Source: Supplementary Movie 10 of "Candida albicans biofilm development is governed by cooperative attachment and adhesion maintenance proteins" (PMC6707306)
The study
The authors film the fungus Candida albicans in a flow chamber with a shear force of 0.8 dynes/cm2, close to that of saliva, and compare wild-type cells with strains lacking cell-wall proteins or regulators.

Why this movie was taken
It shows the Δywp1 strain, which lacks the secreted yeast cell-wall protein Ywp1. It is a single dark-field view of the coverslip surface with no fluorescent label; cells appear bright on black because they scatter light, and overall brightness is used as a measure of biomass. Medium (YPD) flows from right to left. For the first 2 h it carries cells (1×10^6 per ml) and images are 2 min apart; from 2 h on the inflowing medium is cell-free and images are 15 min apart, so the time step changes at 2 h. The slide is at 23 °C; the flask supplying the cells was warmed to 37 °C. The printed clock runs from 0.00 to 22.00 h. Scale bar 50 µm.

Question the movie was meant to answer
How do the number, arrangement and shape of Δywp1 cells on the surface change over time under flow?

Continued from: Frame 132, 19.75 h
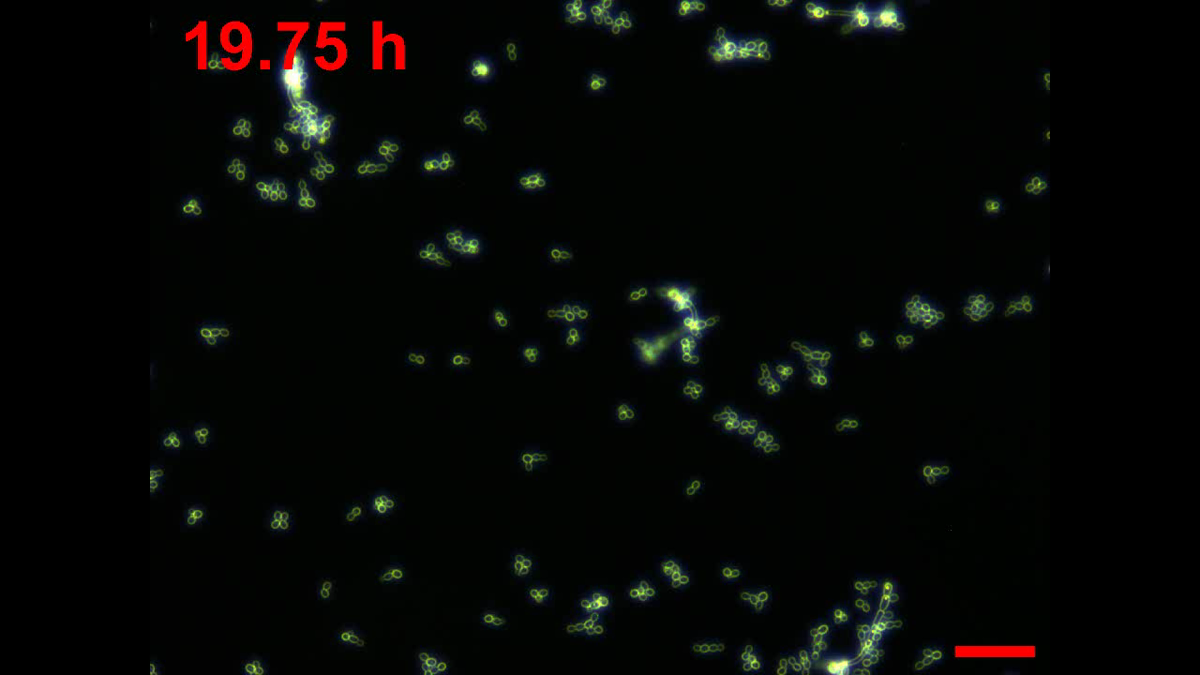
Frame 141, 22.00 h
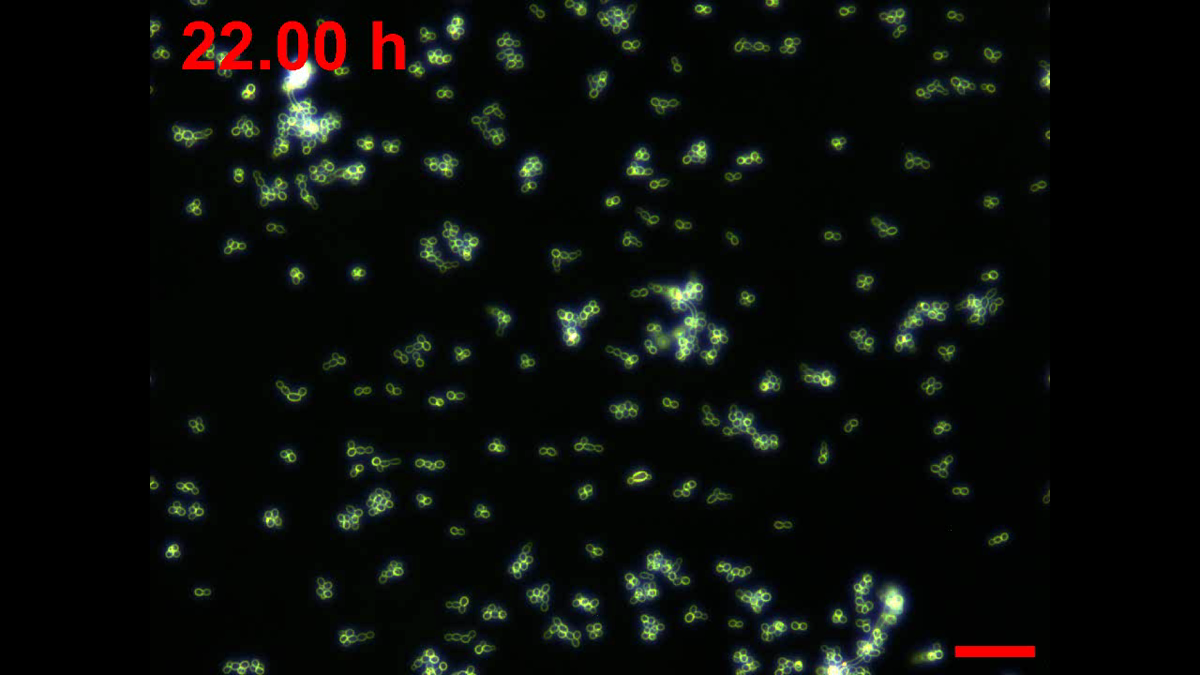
Δywp1 yeast recolonise the glass in one large burst, then bud where they land. Between 20.75 and 21.00 h, about 60 doublets and short chains settle on bare surface, lifting separate bodies from under 90 to about 140, far too fast for division. They were probably shed upstream; a large mass caught near the downstream edge at 20.50 h and gone by 21.00 h shows such material was moving. The tube-bearing cluster at the upper upstream margin leaves in the same step, so arrival and loss again coincide. A smaller exchange follows by 21.25 h.

After that, virtually all bodies hold, and many doublets gain one or two cells by 22.00 h. Two adjoining groups downstream of mid-field merge by 20.00 h and reach about 20 cells. One rosette near the upstream edge loses cells by 20.00 h, so these too are only provisionally anchored.

Round to oval cells dominate, without new long tubes: the movie ends with dispersed yeast colonies, not a continuous hyphal mat. Clusters of yeast-form cells and reseeding from upstream are also reported for wild type at room temperature in a similar flow chamber (PMC5715965), so the form alone cannot be credited to Ywp1 loss.

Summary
Δywp1 biomass on the glass reflects capture plus growth minus shear loss. From 0.00 to 0.73 h, capture from the flow raised attached bodies from about nine yeast to 65–70. By 1.93 h most carried tubes or projections, probably begun in the warm flask and extended on the 23 °C slide. After inflow became cell-free, cells grew mainly in place. By 4.00–6.50 h tubes and mother cells bore oval buds at constricted junctions, forming branched clusters, and an upstream aggregate was probably caught from shed material. Shear removed pieces continually and, in abrupt 15-minute steps ending at 5.50, 7.50, 9.25, 12.25, 15.25 and 16.75 h, 40–70% of the covered area. Some tubes still elongated, but budding prevailed. Yeast-form fragments, probably shed upstream, resettled, notably at 12.25, 15.25, 16.75 and 21.00 h, and budded into small rosettes, two of which doubled in about 2 h. The field ended with about 150 dispersed groups and a few older, tube-based clusters.

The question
The movie answers this clearly for the sequence of change, only partly for its cause. Number rose during seeding (0.00–1.93 h); separate bodies then fell through merging and detachment (6.50, 12.00 h) and climbed to about 150 through resettlement and budding (22.00 h). Arrangement went from scattered singles to thick clusters, then to dispersed rosettes. Shape went from yeast to germ tubes (1.93 h), to mixed tubes and budded chains (6.50 h), to mainly round or oval yeast (22.00 h). Covered area peaked at 7.25 h and was below a quarter of that at 16.75 h, so attachment was not maintained. Total cell number is uncertain because raised masses saturate. In the paper's wild-type movie, large losses stop after 9.00 h and yeast clusters merge, so at 17.75 h wild type covers about five times the Δywp1 area. One movie per strain, without a YWP1-restored strain, suggests poorer retention without Ywp1 but cannot prove it; an earlier account links Ywp1 loss to greater adhesiveness (PMC5766240).

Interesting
1. Detachment is episodic and often coincides with resettlement. Tall and flat groups leave together, so flow pulses, bubbles or passing debris seem likelier than regulated dispersal (moderately confident). The wild-type movie also has steps losing over 40% of its covered area, so the episodes are not peculiar to Δywp1; Δhog1, which quickly forms a hyphal mat, shows none that large, so attachment strength probably decides who survives them. Recording pressure and several positions at once, with a bubble trap, would test this.

2. Late colonies form almost no long tubes, although early settlers did. Warm-flask induction may have faded at 23 °C, or shedding may select yeast-form daughters; the shift itself is clear, its cause is not. Wild type mostly shows short oval buds at 2 h, so the warm flask alone may not explain the early tubes; the strain or its inoculum may matter. Repeating at 37 °C, with an HWP1-promoter reporter and collection of effluent cells, would separate these.

3. The anchoring part may change. Early tubes mostly point upstream with the yeast body trailing, suggesting tube-first attachment; later, some tubes swing around fixed mothers. Mother-cell bonds may strengthen or tube adhesion may weaken, but these were different cells, so confidence is low. Tracking individual cells through stepped shear, with Als3 labelling and comparison with wild type, would test it.

